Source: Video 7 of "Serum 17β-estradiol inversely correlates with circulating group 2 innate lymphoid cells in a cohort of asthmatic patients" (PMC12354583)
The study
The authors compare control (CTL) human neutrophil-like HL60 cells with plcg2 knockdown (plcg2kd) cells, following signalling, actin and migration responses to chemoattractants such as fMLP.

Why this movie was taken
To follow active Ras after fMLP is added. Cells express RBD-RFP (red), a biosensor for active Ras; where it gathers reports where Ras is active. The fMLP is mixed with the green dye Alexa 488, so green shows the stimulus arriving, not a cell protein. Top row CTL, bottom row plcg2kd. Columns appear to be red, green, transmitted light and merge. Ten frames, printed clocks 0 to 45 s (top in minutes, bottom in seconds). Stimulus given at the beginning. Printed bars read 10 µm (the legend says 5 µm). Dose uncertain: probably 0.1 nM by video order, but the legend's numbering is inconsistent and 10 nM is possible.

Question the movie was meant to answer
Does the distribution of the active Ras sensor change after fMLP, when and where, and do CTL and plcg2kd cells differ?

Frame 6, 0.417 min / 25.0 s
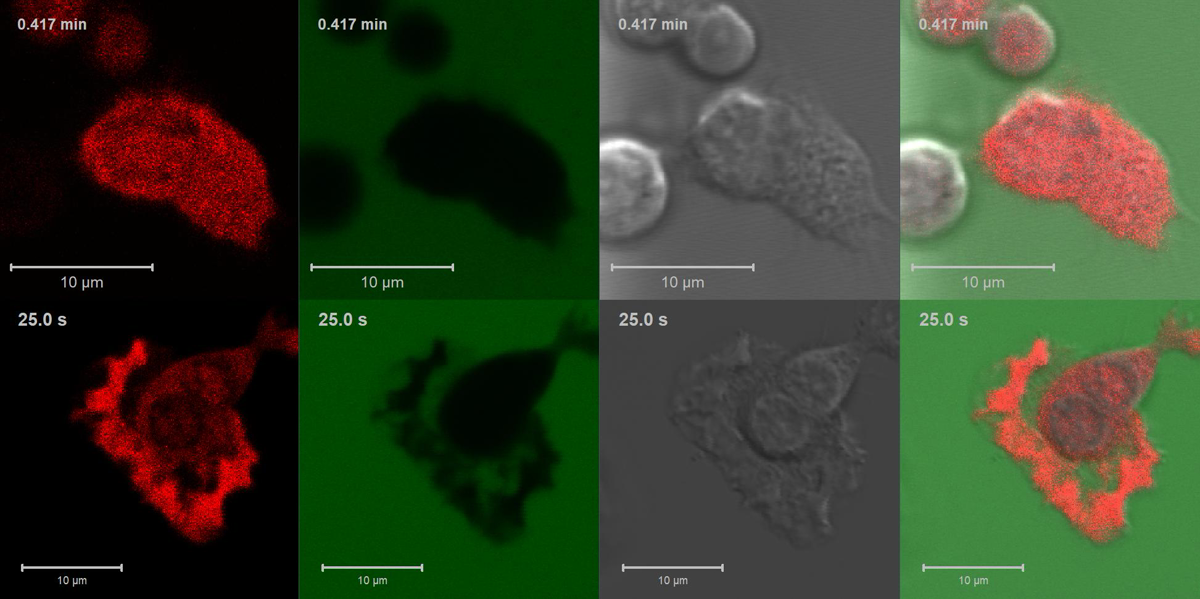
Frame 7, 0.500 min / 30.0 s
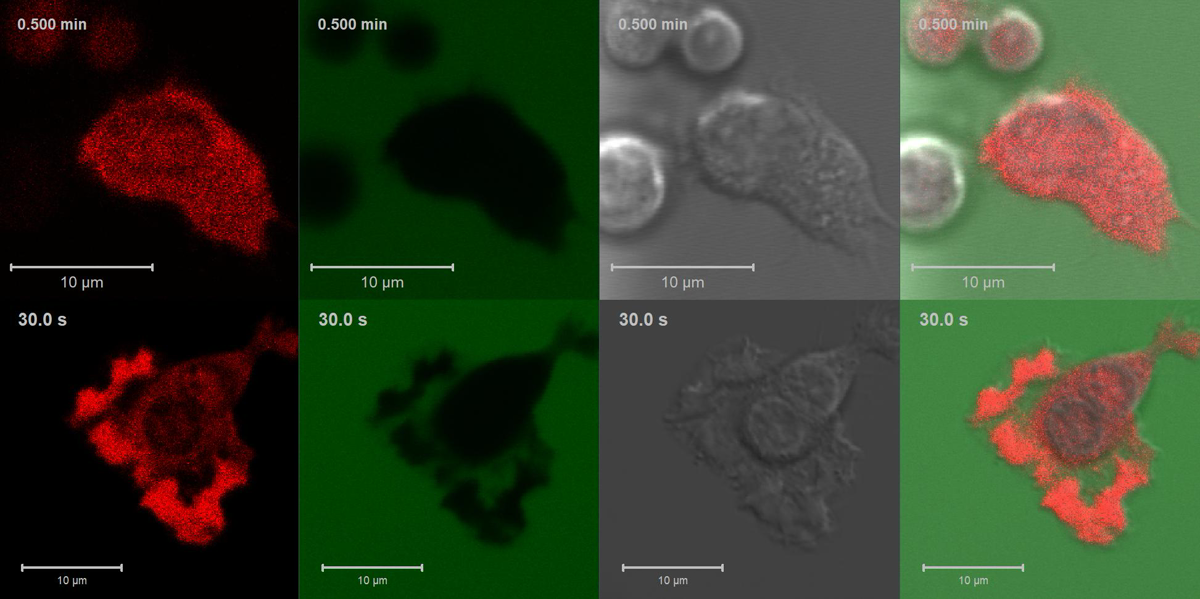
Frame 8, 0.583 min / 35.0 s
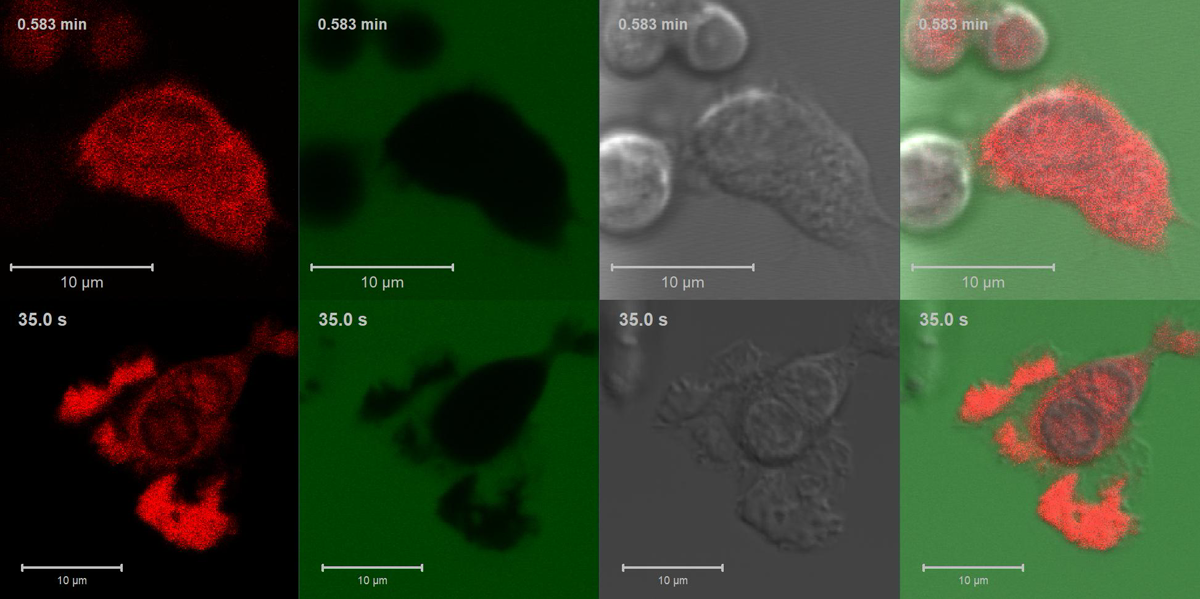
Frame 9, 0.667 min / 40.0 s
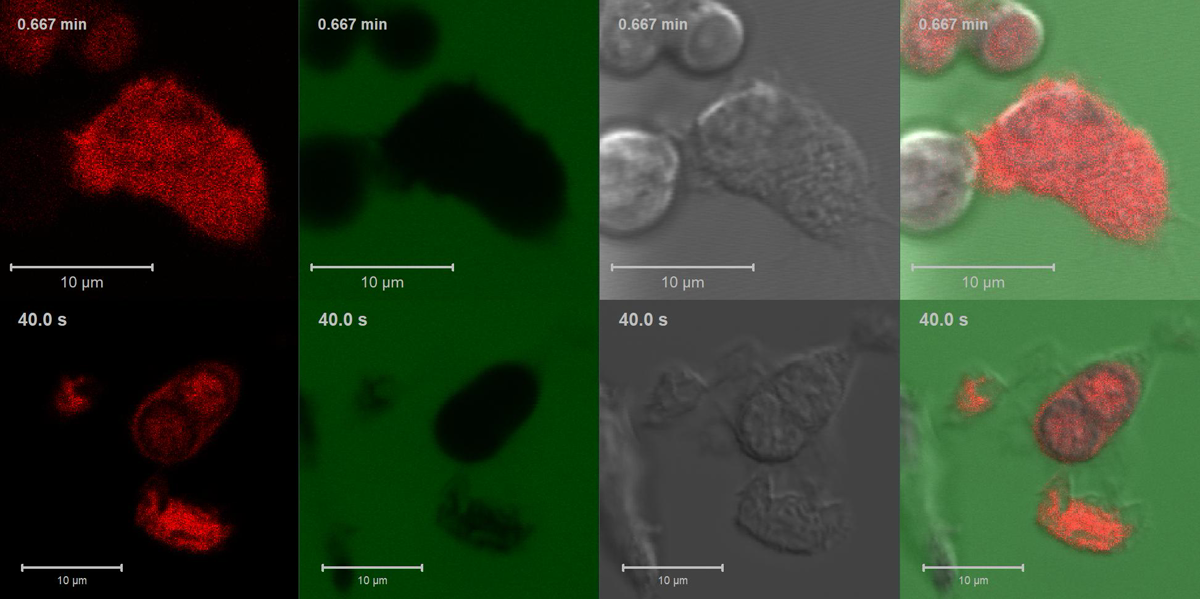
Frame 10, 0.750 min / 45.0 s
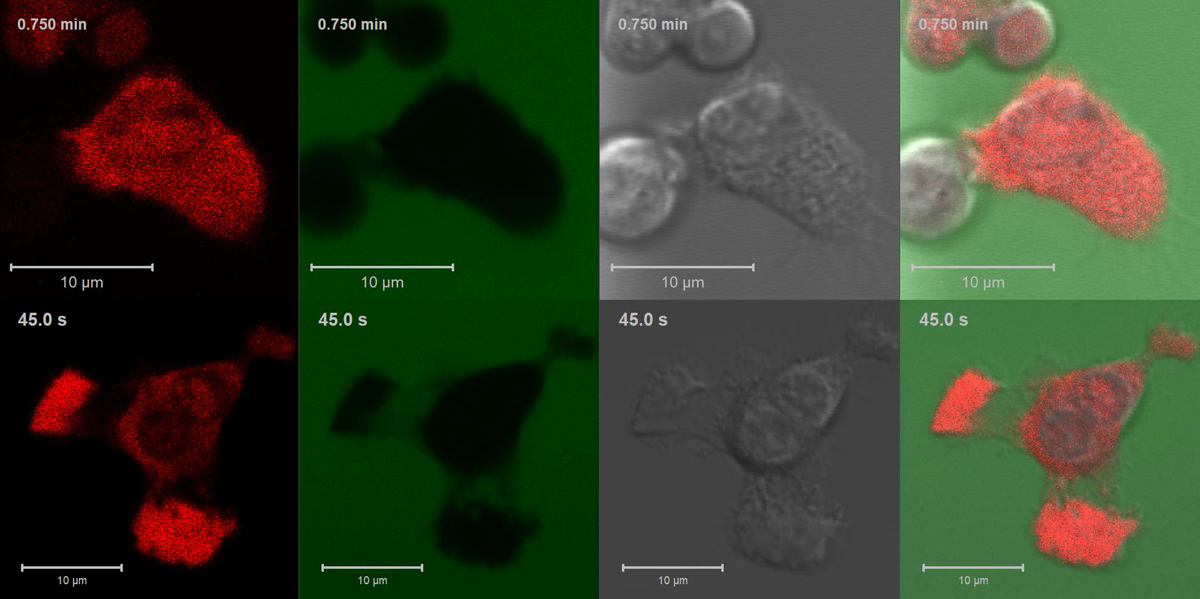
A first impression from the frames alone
One continuous Ras-rich band resolves into two fronts that advance in different directions. Seen: the smooth band at 20 s becomes lobed at 25 s and patchy at 30 to 35 s. By 45 s two broad sensor-rich sheets have advanced while the lamella between them has withdrawn in dye exclusion and transmitted light. The side patch shrinks while the others grow. Known: Ras and actin can form local self-reinforcing, mutually competing systems in migrating cells. Inference: weak inhibition may let two fronts coexist in a bath of attractant where a neutrophil would usually settle on one. Sensor-poor intervening lamella could alternatively have been lost for adhesive or contractile reasons.

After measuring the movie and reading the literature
One knockdown cell's Ras-rich front breaks into two
In 1 of 1 neutrophil-like cell lacking PLCγ2 in this movie, a broad skirt rich in active-Ras sensor broke up within about 25 seconds into two sheets moving roughly at right angles, a familiar kind of front splitting that one cell cannot tie to the knockdown.

The test that would decide the cause could not be run: fronts counted over minutes in shape-matched control, knockdown and rescued cells. What follows describes 1 of 1 knockdown cell in this movie.

A neutrophil usually settles on one leading edge, so a cell in even attractant that sends out two is worth a check. The active-Ras sensor lies in a skirt of lamella around the left and lower sides. The first reader calls it smooth at 20 s. It was not: at 15 and 20 s a lower-left notch had roughly half the neighbouring signal or less. The notch filled at 25 s, giving one connected region at a middle threshold but three at a higher one; the skirt then broke, leaving three main pieces at 35 s and two large ones at 45 s. From 20 to 45 s the upper edge moved 5.9 µm left and the lower edge 3.2 µm down, while lamella between them withdrew in dye exclusion and transmitted light. The side patch was lost, apart from a small rim remnant at low threshold. The survivors barely grew: +4 to +12% for the upper, -1 to +5% for the lower. Frames at 10 and 40 s are out of plane.

Sensor and dye exclusion vary together within the lamella (r = 0.83-0.89), so the split is chiefly a change of shape. Thick front regions still carry about 3.4 to 4.2 times the body's sensor per unit excluded dye. Whether Ras or retraction comes first is untested.

In the other active-Ras movie the knockdown cell also forms two arms, making 2 of 2; its right arm shrinks from 1219 to 231 px between 55 and 85 s. Coexistence may be passing, but the left side dims too, so some of this loss may be bleaching. Of two control cells, one (10 nM) shows separated patches at times, with wandering focus; the other, in this movie, is compact and barely responds. Sensor contrast here differed between the two cells even before stimulus (2.26 against 1.40). These counts do not favour a knockdown effect, though they cannot exclude one.

The listed paper is unrelated. The true source, PMC12354650, reports sustained sensor at 'expanding protrusion sites' for this movie; no passage I read discusses splitting, and its Figure 3 could not be opened. The nearest opened work, in Dictyostelium, already describes several patches after uniform stimulus and Ras patches preceding apparent tip splitting; Cdc42-null HL-60 fronts frequently split. What remains new is one example in a PLCγ2-knockdown cell: a new case of a known kind.

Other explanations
1. Weak inhibition from PLCγ2 loss specifically permits coexisting fronts (about 8%). Count: 2 of 2 knockdown against 1 of 2 control Ras cells, which separates nothing. For: paper reports stronger, longer Ras and actin responses in knockdown cells; Video7 sensor contrast (98th percentile/median) 2.1-2.8 in knockdown, 1.4-1.6 in control. Against: that contrast was already 2.26 against 1.40 at 0 s, before dye arrived, so it reflects starting shape or state; the Video7 control is compact and barely responds; the Video6 control shows separated patches.
2. Adhesive or contractile retraction of the middle, Ras merely marking surviving ruffles (about 35% as a component, compatible with the best explanation). For: retraction in DIC and dye; body centroid moves about 2.6 µm toward the gap (198,97 to 180,116). Untested: no adhesion or myosin marker.
3. Focus artefact as the main cause (about 5%). For: frame 9 out of plane, frame 10 may differ slightly, and a faint thin link joins upper arm to body at 45 s. Against: patches already separate at 35 s; DIC shows the gap. No volume, so a thin joining lamella is not excluded.
4. Flow or pipette disturbance (about 5-10% contribution): objects pass the cell at 35-40 s. Untested.

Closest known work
Nearest opened: PMC3127810 (passages), Dictyostelium: uniform stimulus gives several patches; RasGTP patches come and go and precede apparent pseudopod tip splitting. Same: Ras patches and splitting. Left as new: only one example in a PLCγ2-knockdown HL-60 cell.
PMC12354650 (opened): same movie, sustained Ras at expanding protrusions, no splitting analysis in the passages read.
PMC10553818 (passages): Cdc42-null HL-60 cells have broad unstable fronts that frequently split; two PI3K-driven sites compete. Differs: Rac/PIP3, optogenetic.
PMC9630474 (passages), review: Ras reactivates at protrusion sites after uniform stimulus; capri-knockdown cells have very active protrusions. Differs: no splitting sequence.
PMC4900667 (passages): membrane tension limits secondary fronts in neutrophils; no Ras.
PMC13011933 (opened): competing Ras/actin protrusions; two-front states about 23-25% of protrusive time in cited counts.
PMC11795228 (abstract only): Cdc42 or RhoA depletion in PLB-985 cells gives multiple pseudopods.

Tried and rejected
Dye exclusion as a thickness stand-in: explains much of the pattern, not the front enrichment. Debris tracking for drift: unreliable after frame 5. Thresholds 90/110/130: two large fronts at 45 s hold at all three, but timing of the split, extent of growth and a small side remnant depend on threshold. Lower-sheet area in a check was cut by the label mask and body mask, so a check is used. Automatic patch counts in Video6 too noisy to compare control with knockdown. Video7 control as negative control: mismatched in shape and response, and contrast differed before stimulus. True source Figure 3: unavailable.

